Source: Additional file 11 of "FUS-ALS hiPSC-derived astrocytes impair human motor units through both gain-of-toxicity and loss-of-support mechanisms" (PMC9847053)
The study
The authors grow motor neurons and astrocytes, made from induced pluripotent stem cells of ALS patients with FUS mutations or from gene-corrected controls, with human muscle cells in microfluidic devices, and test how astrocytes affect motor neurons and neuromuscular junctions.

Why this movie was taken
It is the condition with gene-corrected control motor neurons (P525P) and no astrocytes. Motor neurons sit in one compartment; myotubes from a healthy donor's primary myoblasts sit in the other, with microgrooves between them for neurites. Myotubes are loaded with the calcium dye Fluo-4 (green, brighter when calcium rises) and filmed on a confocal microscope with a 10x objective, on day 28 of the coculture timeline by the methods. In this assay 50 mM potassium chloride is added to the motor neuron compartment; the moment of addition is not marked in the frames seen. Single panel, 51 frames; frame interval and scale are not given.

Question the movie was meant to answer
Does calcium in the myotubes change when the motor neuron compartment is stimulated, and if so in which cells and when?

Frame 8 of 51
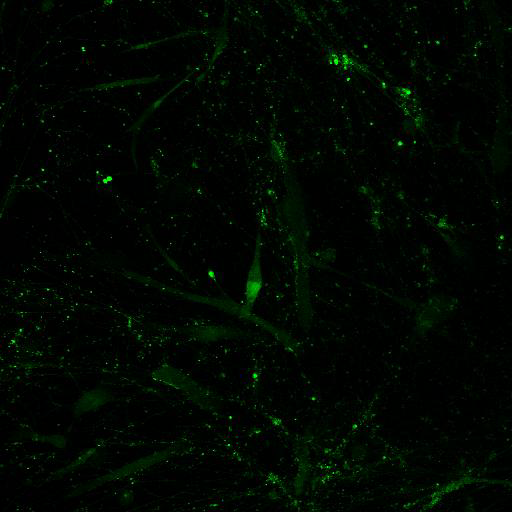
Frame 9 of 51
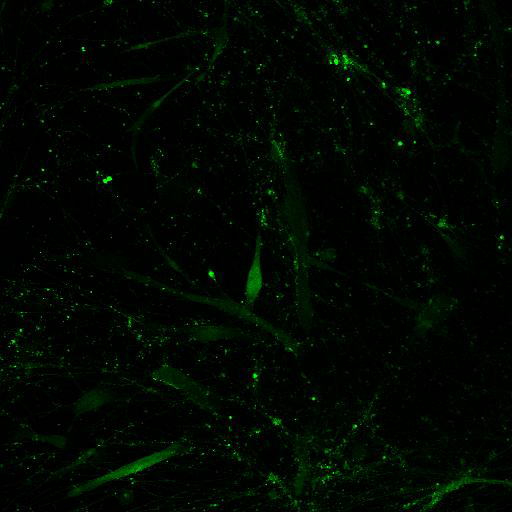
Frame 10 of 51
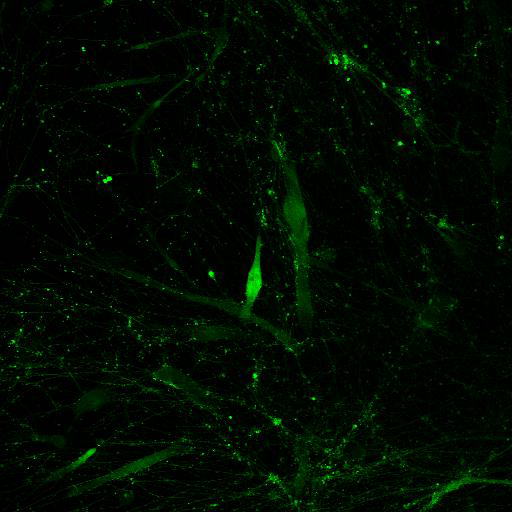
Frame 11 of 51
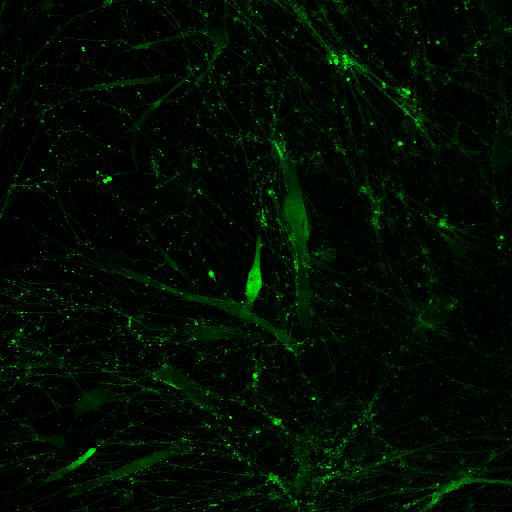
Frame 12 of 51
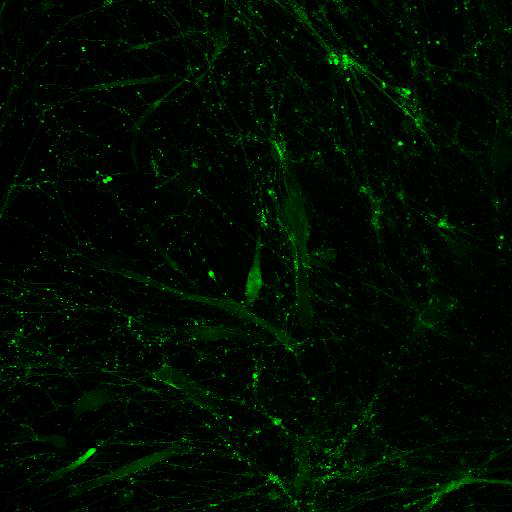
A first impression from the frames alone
The first myotube is already near its peak while neighbouring axons have barely begun to brighten. Seen: in frame 9 the long myotube is about three times its resting Fluo-4 along its visible length, while fine axons beside it are only slightly raised. In frame 10 those axons are bright and the myotube has lost about 40% of its rise. Cells on the same lines are scanned at nearly the same moment, so this order is not produced by scan position. Inference: a few early action potentials may have triggered the muscle before axonal calcium built up under sustained depolarization, making bulk axonal Fluo-4 a late marker of drive. Alternatives are a spontaneous spike, a leak reaching this myotube first, or slower dye kinetics in thin axons.

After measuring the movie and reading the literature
Muscle cell peaks just as nerve fibres brighten
One muscle cell of three that responded was near its brightest calcium signal when nerve fibres on the same scan lines had made only about a fifth of their rise, but those fibres had already begun to brighten, so which started first is unresolved.

The tests that would settle cause (receptor block, tetrodotoxin, no neurons, faster imaging) cannot be run on these movies. What follows is about timing only, and rests on one tube.

The observation is real. The lower-left myotube goes from 1.03 to 3.03 times rest in frame 9 and loses 40% of that rise in frame 10. Axons on its rows are at about 20% of their rise in frame 9 and near maximum within two frames. Drift, clipping and glare do not explain it. It is 1 of 3 abrupt responders here.

The inference of order is weaker. Within frame 9, axons in the upper half show no rise, and the signal grows downward to 34%; frame 10 carries on from 23% at the top. Read as a top-to-bottom scan, axons begin at frame time 9.59 (9.54-9.62) and the tube is read at 9.92. A horizontal step inside the round cell in frame 8 fits that direction; a spatial sweep is not fully excluded. So axons were already rising when the tube was first seen bright. But the tube may have started at any time from 8.92, and its frame-8 value is slightly high (z about 2.6, on a slow trend). A true muscle-first start remains possible.

Other cells give limited help. The short cell is silent in frame 9 on overlapping rows and fires by frame 10. The vertical cell is near peak when its axons are at 53%, but its onset could lie anywhere between no axon signal and that level. So differing thresholds are suggested by one cell only.

Elsewhere the early pattern is seen in 0 of 5 boxed cells. In file 12, axons are at 54-64% the frame before two cells jump; in file 7, axons are at about half or more before the main rise of two cells; in file 8, one cell follows the axons, with a noisy axon baseline (SD 0.17). Bulk axonal calcium as a generally late marker of drive is therefore not supported by the cells measured.

A spontaneous spike is less likely: before frame 9 only the round cell steps. A leak is less likely, as the large directly stimulated cell decays slowly, though other directly stimulated cells vary. Slow axonal dye is not supported by the large cell, although one file 13 cell shows a small early lead.

The paper's Fig. 6J plots myotube curves with no axon trace or latency, and I found none in text or captions. The nearest paper opened, PMC13759529, shows tubocurarine-sensitive myotube responses to KCl without this timing in the passages read. This is a minor, single-tube result, useful mostly as a caution about scan timing.

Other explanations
1. True muscle-first start: a few impulses trigger the tube before bulk axonal dye rises (0.2). For: onset window 8.92-9.92; frame-8 value z about 2.6. Against: no cell of 5 in files 12, 7, 8 does this, and the axons are already up when the tube is first seen bright.
2. Spontaneous spike by coincidence (0.1). For: the round cell steps in frames 4, 8 and 47 without a new axon ramp. Against: in a scan of 238 cell tiles, every step above 0.4 F0 before frame 9 (frames 4, 8) is in the round cell; the long tube has no second comparable step in 51 frames. The short cell does repeat (frames 15-23), inside the axon response.
3. KCl or pressure leak reaching this tube first (0.07). Against: the directly stimulated large cell in file 13 falls slowly (4.15, 3.95, 3.72), this tube fast. Against that: other file 13 cells vary; the top-left cell falls from 3.17 to 2.63 and then rises again.
4. Slow dye in thin axons (0.03). Against: in file 13 the large cell lags neurites at first (21% against 39%), then leads (100% against 87%). For: one file 13 cell shows 3-6% rise in frames 7-8 while neurites read 0. Neurite mask crude.
Scan position cannot make a 100% against 22% difference on the same rows. A spatial sweep from bottom to top is not fully excluded as the source of the row gradient; then 9.59 would not be a time, though axons on the tube's own rows are still up in frame 9.

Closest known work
Nearest, opened at passages: PMC13759529. Same: human iPSC motor neurons and myotubes in compartments, one calcium dye in both, KCl on neurons, both respond; d-tubocurarine blocks the myotube but not the neuron response. Differs: 10 mM KCl, Cal-520, same-donor muscle; no axon-against-tube order in the passages read. Left as new: one tube's early transient relative to same-line axons, with order unresolved.
PMC9847053 (source, opened): myotube curves only.
PMC9655384 (opened at passages) and PMC11222430 (opened, keyword hit only in references): no axon-muscle timing found.
PMC5149534 and PMC11727817: search openings only, not opened. The latter reports fast neuronal Fluo-4 AM signals of 1-3%, a lead that brief spiking could be missed in bulk dye.

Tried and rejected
Glare, clipping, drift, repeated frames: rejected. Row-to-time factor: ordering cannot separate 0.25 to 1.0; it rejects 0 and fits worse at 1.5 or more, so little dead time rests on the near-continuous 9/10 boundary, where the value dips from 0.31 to 0.23. Timing the tube's onset from its rows: the frame 9 to 10 rise ratio varies 1.4-2.0 without a trend, no information. Automatic cell detection in other movies caught mostly axon bundles, so boxes were hand-placed. File 10 box unusable (its cell dims).

